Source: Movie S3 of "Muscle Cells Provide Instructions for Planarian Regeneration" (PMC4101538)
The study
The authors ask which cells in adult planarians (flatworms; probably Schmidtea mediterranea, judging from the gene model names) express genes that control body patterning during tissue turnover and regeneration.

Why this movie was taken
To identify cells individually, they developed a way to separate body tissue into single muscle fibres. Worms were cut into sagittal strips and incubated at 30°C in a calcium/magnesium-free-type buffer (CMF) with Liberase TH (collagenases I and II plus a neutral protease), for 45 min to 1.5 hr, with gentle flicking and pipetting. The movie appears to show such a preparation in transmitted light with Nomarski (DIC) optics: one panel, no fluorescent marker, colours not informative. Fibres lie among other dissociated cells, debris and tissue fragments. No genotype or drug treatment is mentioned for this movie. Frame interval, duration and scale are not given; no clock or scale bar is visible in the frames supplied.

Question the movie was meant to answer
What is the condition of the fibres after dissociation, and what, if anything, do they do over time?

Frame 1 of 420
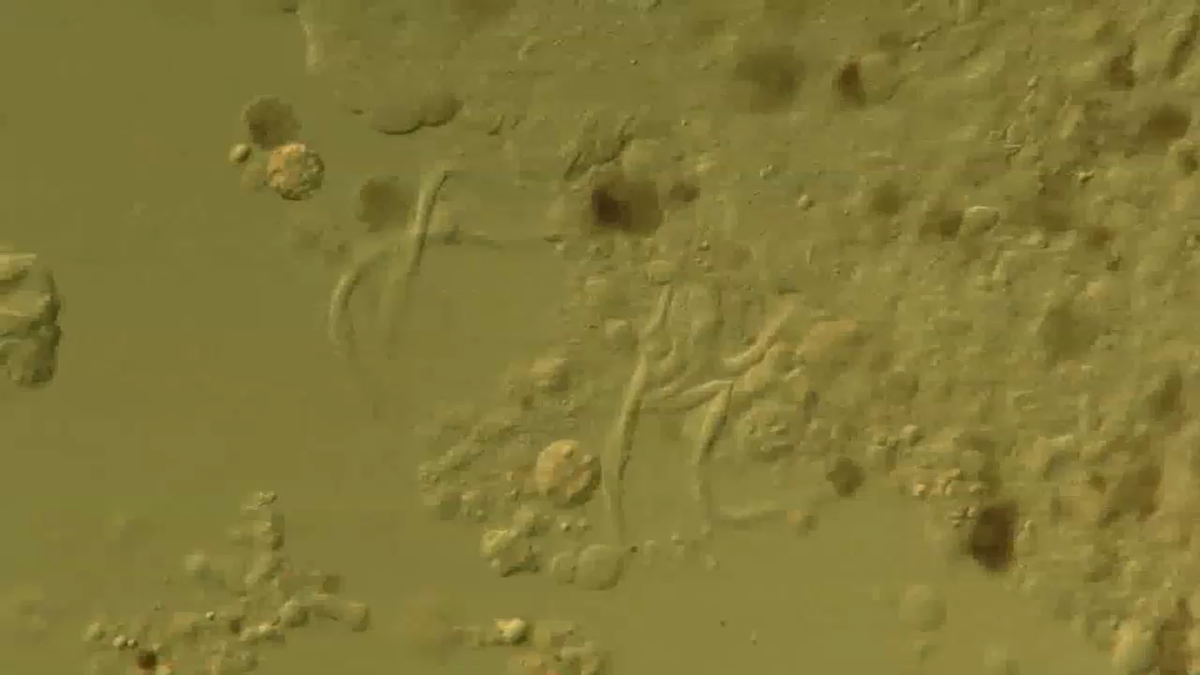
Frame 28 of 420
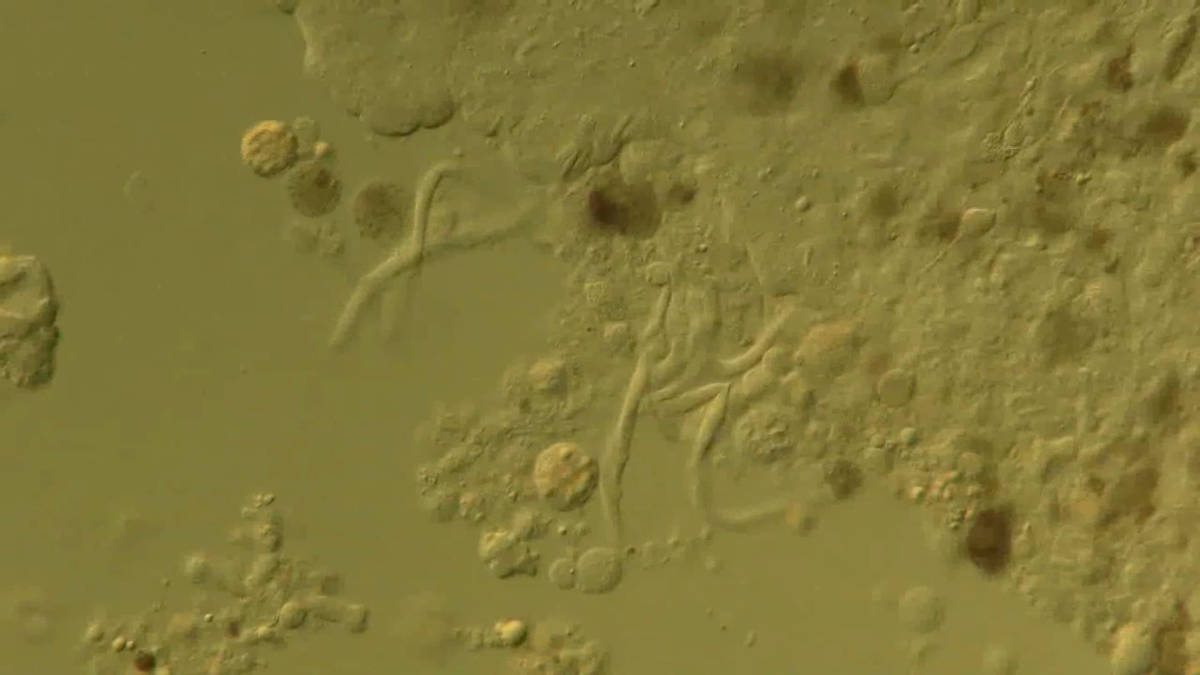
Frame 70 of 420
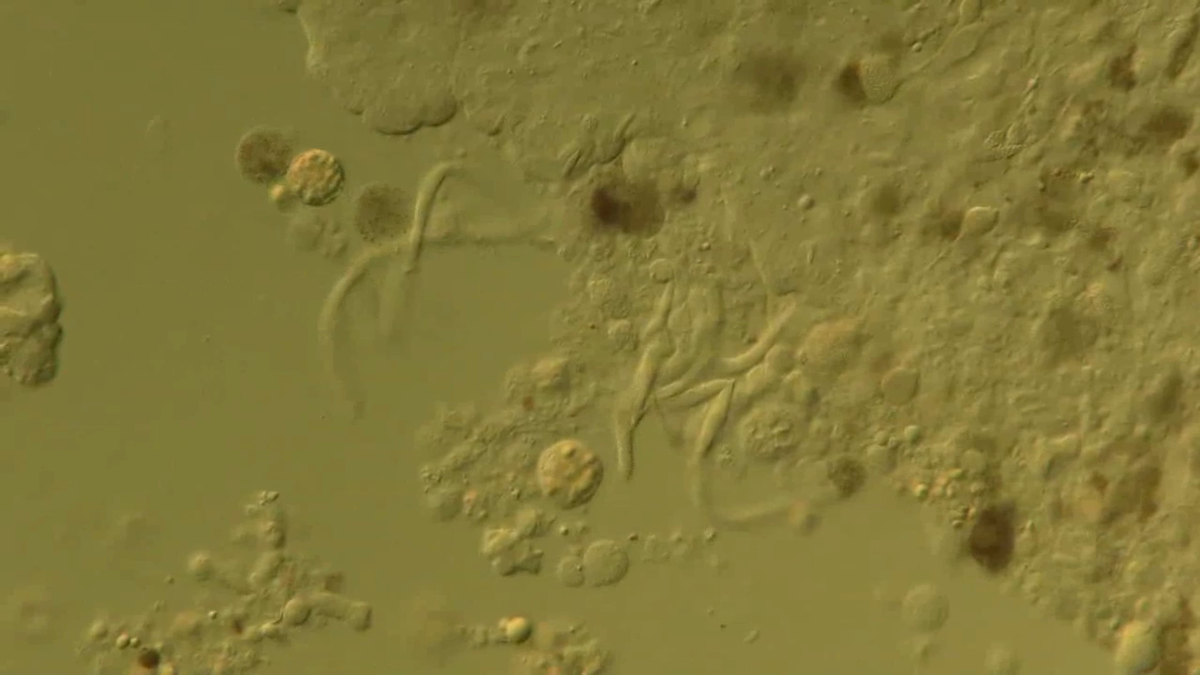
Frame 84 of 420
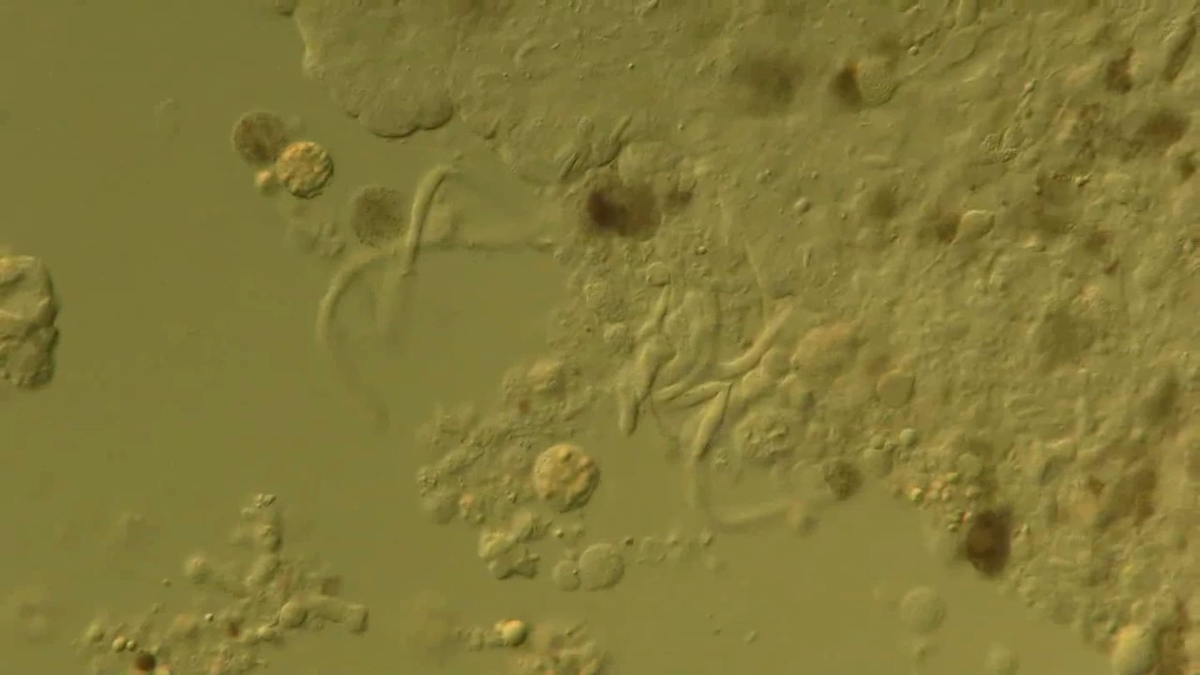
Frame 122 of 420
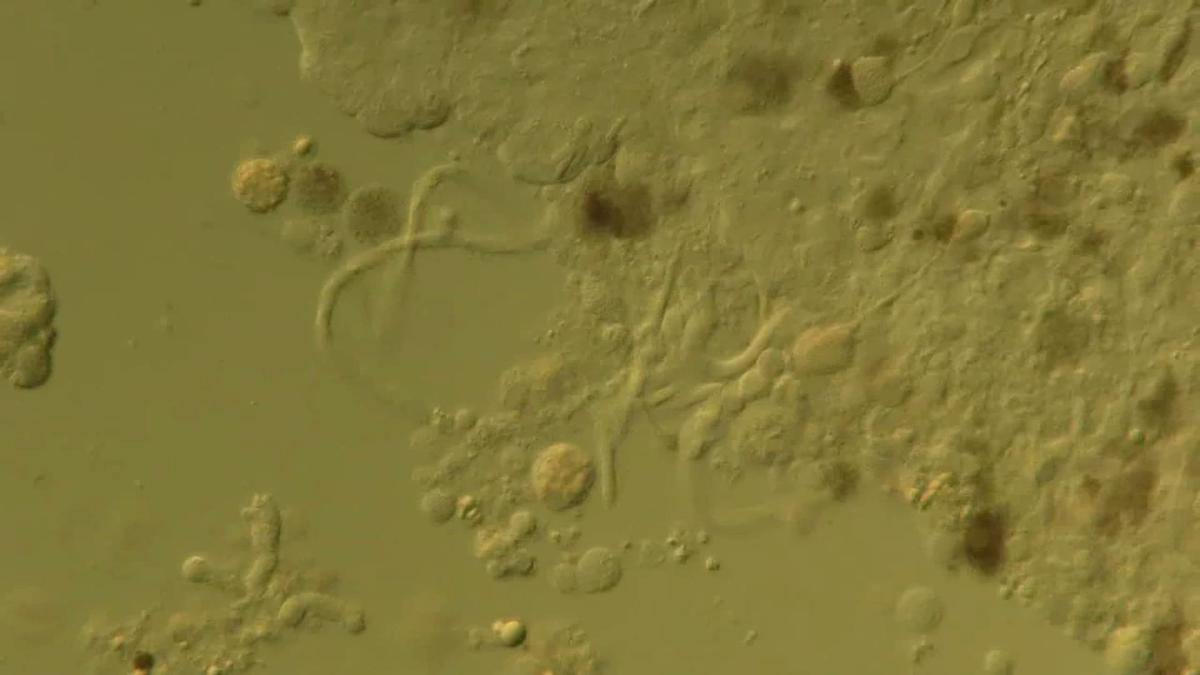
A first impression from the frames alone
A partly freed muscle fibre contracts and recovers with no known stimulus in a low-calcium buffer. Frames: the free end draws back, the shaft thickens and straightens by frames 24-36, then the end moves out again by about frame 60 while nearby cells stay put. Knowledge: muscle contraction needs a rise in calcium inside the cell, and CMF-type buffers are meant to lack added calcium and magnesium. Inference: stored calcium, calcium leaking from debris, or calcium added with the enzyme could trigger it. Recovery argues against simple death contracture. The fibre may already have been changing when recording began, so a trigger linked to illumination or handling is also possible.

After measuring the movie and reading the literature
Freed flatworm muscle fibres contract and then relax
In one movie of digested planarian tissue, two of four fibres that can be followed shorten, thicken and lengthen again in a buffer with no added calcium; the authors made the movie to show that their fibres can contract, and why they contract here was not tested.

What cannot be tested here comes first: this movie has no calcium dye, drug, clock or z-stack, so neither the calcium source nor the trigger of the contraction can be decided.

The event itself is real. In planarian tissue being digested in CMF, 2 of the 4 fibres that I could follow shorten and re-extend, once each. Fibre 1 goes from about 358 px at frame 1 to 239 px at frame 36 and is back at 340 px by frame 60. Fibre 2, still until about frame 61, retracts by about 59% by frames 94-97 and returns to full length by about frame 180. Both thicken as they shorten and thin again: about 12 to 15-16 px, and 12.5 to 18 px, while a crossing fibre stays near 10 px over fibre 1's event. Across 11 time points width falls with length much as a body of fixed volume requires, though with 15% scatter. Landmarks move 3 to 5 px at most, and no lamp step occurs. Tilting does not explain it, since the long state is the blurred one.

Some measurements limit this. In fibre 1 the part beyond a kink hardly changes, whereas the part nearer the tissue roughly halves, and the base moves. Some of the visible change may therefore be the fibre being drawn in. Thickening in both fibres argues that this is not the whole story. Also, fibre 1 ends up longer than at frame 1, so recording began part-way through its contraction.

The different timing of the two fibres speaks against one shared jolt, although delayed effects of handling or light remain possible. Recovery argues against death contracture.

The calcium puzzle is weaker than it looks. CMF lists no calcium salt but no chelator either, and contains 1% albumin and about 16 mM potassium (concentration calculated by me). In schistosome fibres, leaving out calcium still let 15% contract to a peptide, EGTA was needed to stop this, and caffeine could use an internal store. Residual calcium or stores could do the same here; that is inference.

The source paper cites this movie as showing "intact, contractile muscle fibers", and Figure 3F shows similar troponin-positive fibres. Figures 2 and 4 and the supplements add nothing on contraction.

Verdict: the observation is confirmed in 2 of 4 fibres of one preparation. Reversible contraction is supported; its cause is untested. It is the stated purpose of the movie, so interest is low.

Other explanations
1. Fibre drawn in by its base or by tissue, or recoiling elastically, rather than shortening along the visible part (about 7%). For: the base moves and the kink-to-tip distance changes little. Against: the visible shaft thickens about 1.3-1.4 times in fibre 1 and about 1.4 times in fibre 2, landmarks are near-static, and the two fibres move at different times. This rival still leaves muscle contracting, out of view.
2. Tilting out of the focal plane without shortening (about 3%). For: the extended distal end is blurred at f84-120. Against: the short state is sharp and thick; the long state is the tilted one, so projection underestimates the shortening. A z-stack would settle it; none exists.
3. Lamp or handling as trigger (about 25% as a contributor). For: fibre 1 was already shortening at f1. Against: fibre 2 starts about 60 frames later with no brightness step; 2 of 4 fibres do nothing. A delayed effect is not excluded.
4. Death contracture (under 5%). Against: 2 of 2 moving fibres re-extend and stay extended for more than 200 frames. Changes around them at the end coincide with refocusing.
5. Contraction on internal stores alone, with no outside calcium (about 35% among calcium sources; untested).

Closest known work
Nearest: PMC4101538 (source, opened by passage): the same movie, stated to show contractile fibres. Left over: the measured size, the recovery and the second fibre, which are details and not a new finding.
Nearest independent: PMC2919380 (opened): dispersed Schistosoma mansoni fibres contract, and relax when the stimulus stops; 15% still respond in nominally calcium-free medium, none with EGTA; caffeine works from stores. Same: flatworm, enzyme-dispersed, reversible, little outside calcium. Different: parasite, applied stimulus. Left over: planarian fibres with no stimulus described.
Its reference list names Moneypenny 2001 (dispersed fibres of the turbellarian Procerodes littoralis) and Day 2000 (ryanodine receptor channels in flatworm fibres); I know these by title only.
PMC3168483 (opened): gut smooth muscle segments contract rhythmically in calcium-free EGTA solution, attributed to stores; isolated cells do not. Different animal and tissue.
PMC4744845 (searched within, no match, possibly a search failure).

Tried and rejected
Stage drift, refocusing, duplicate frames and a lamp step do not account for the shortening. The first automatic trace failed at f274 and cut the curve at f1, so hand-traced lengths are quoted. My first report compared width squared x length at f36 and f171 only; over all 11 points it varies by 15%, so it now counts as approximate support. The tip finder on fibre 2 gave no value before f64 and is unreliable from f124 on. No conversion to seconds or micrometres: no clock or scale. The other movies are fixed tissue and serve neither as repeat nor as control.

